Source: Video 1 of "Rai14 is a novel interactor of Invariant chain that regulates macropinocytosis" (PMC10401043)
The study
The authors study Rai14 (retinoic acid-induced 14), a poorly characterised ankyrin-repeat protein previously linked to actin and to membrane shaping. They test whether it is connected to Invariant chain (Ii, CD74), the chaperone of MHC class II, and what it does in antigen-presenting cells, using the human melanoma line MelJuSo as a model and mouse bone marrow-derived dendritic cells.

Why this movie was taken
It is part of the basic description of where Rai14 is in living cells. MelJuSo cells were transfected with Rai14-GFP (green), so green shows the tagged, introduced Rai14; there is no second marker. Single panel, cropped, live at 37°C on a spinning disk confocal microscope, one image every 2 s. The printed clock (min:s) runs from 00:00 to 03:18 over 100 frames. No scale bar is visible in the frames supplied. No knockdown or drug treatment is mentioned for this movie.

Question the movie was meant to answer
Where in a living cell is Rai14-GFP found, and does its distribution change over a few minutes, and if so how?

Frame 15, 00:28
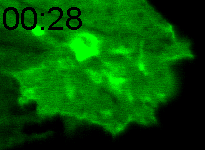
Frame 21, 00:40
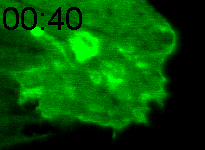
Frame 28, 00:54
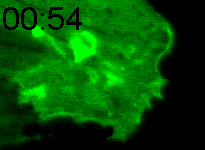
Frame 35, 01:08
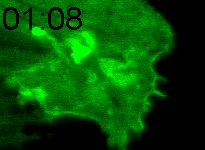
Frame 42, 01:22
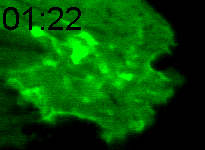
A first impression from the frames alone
Rai14 lines lie inside a sheet before the sheet's edge retracts onto them. Seen in frames: three times a thin Rai14-GFP line lies well inside a sheet while the membrane still extends beyond it. The edge then draws back to that line, which becomes the rim. The line beside the upper spike hardly moves while the edge comes to it. Established knowledge: thin lamellipodia meet a slower lamellum, and concave edges between adhesions carry contractile actin arcs. Inference: Rai14 may mark the place where the next retraction will stop, such as an arc or lamellum boundary, and so predict the future edge instead of following the current one. A thickness step or membrane fold at the base of the sheet would look the same with one label.

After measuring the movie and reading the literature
Ruffling sheets often fall back to existing lines
In one cell, thin sheets at the edge often collapsed back to a bright Rai14 line already inside them, but in half of the traced cases that line had recently been the rim and similar lines appear with a membrane marker in another cell, so a fold or step in cell shape explains it better than a special Rai14 signal.

What cannot be tested comes first. This movie has one label and one cell, with no volume marker, membrane dye, z-stack, actin or myosin, so cause is open. No other movie offers enough retractions to repeat the test.

The reader saw three Rai14-GFP lines inside protruding sheets that later became the rim. One of three holds as described, and only along part of its length. At the upper side of the pointed corner a line stays near x = 174 while the sheet passes beyond it twice and returns. The tip below has no separate line before it retracts. At the tongue base no line precedes the retraction. In the web beside the upper spike, the line first forms as the free rim of a notch, is nearly hidden by a thin veil, and reappears as the veil goes. The veil partly fades in place; I infer that it lifts out of the optical section, as ruffles do.

Across the margin the association is real in this cell. Reached line pixels stop the edge in 0.59 of cases against 0.35 for matched points. Among 31 line tracks, 24 were not reached within 30 s; of the 7 reached, 6 stopped the edge and 1 was crossed. But lines moved to other times do at least as well, so the place is favoured, and no foresight is shown.

I first thought these lines were simply old rims. That is too broad: 3 of 6 stopping tracks had been rim in the previous 40 s, and stopping line pixels had no more rim history than other stopping points (0.69 against 0.75).

The lines do not look specific to Rai14. In one Video 3 cell, Rai14 margin ridges match surface MHC II ridges (correlation 0.73, shifted 0.15), though only 44% of line pixels overlap. One Rai14-silenced cell shows a PIP2 line inside a sheet.

The source paper shows this cell with Rai14 on ruffles but does not discuss these lines. The nearest opened paper describes a slower actin boundary behind a re-protruding sheet; a review describes ruffles with spikes and veils folding backward. What remains new is only that Rai14-GFP is visible on such lines in one cell.

My best reading is a lasting step or fold at the base of transient ruffles (60%). An actomyosin arc carrying Rai14 is the main rival (25%). Imaging in z with free fluorescent protein, a membrane dye and myosin II would decide.

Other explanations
(1) Contractile actin arc or lamellum boundary carrying Rai14 that stops retraction (about 25%). For: stationary, concave, between spike and lobe; 3 of 6 stopping tracks had no recent rim history; Rai14 binds myosin II in the source paper; a festooned lamellum boundary through adhesions is established. Against: no actin, myosin or adhesion marker; similar lines with membrane markers. It can coexist with a step.
(2) Rai14 laid down in advance, itself setting the stopping point (about 7%). For: 6 of 7 reached tracks. Against: event 2 and the event-1 tip stop without a prior line; 24 of 31 tracks are not reached within 30 s; time-shifted lines do as well; line in a Rai14-silenced cell. No causal test exists.
(3) Chance or segmentation artefact (about 8%). For: 1 cell, 7 reached tracks, no advantage in 2 of 9 time blocks. Against: matched and spatial nulls are lower; the event-1 line is plain in the kymograph.

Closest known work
Nearest: PMC2535565 (opened): a festooned lamellipodium/lamellum boundary through adhesions, with the lamellipodium protruding again from the new base. Same: thin sheet beyond a slower line. Differs: actin flow, no Rai14, no test of retraction stopping on the line. Left as new: only that Rai14-GFP is visible on such lines in 1 cell.
PMC10401043 (opened): same movie; Rai14 on ruffles with MHC II; no line-versus-retraction analysis.
PMC12752515 (opened): GFP-Rap2a accumulates on ruffles as they retract and is proposed to end retraction; recruited during it, not beforehand.
PMC5730206 (opened): IQGAP1 in retracting areas of melanoma cells; not a line set ahead.
PMC11507850 (opened): review; ruffles with spikes and veils fold backward at the edge.
PMC11387738 (opened by keyword): RAI14 on F-actin with NF2; no edge dynamics found.
PMC4167701 (abstract only): lamellipodia advance and retraction beside filopodia.

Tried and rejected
First stop test (0.44 v 0.23) had a time-shift null biased by current rims; repeated with internal lines only. My inherited-rim explanation was tested at pixel and track level and did not hold as a general rule, so it was narrowed to event 3 and 3 of 6 tracks. Video 3 ridge correlation 0.88 was inflated by a bright static fibre and the drawn circle; 0.73 is used. Video 3 stop test rejected for lack of retractions. Video 5 MHC II profile too noisy. Peak contrasts of a check replaced by fixed bands. No drift correction was made.

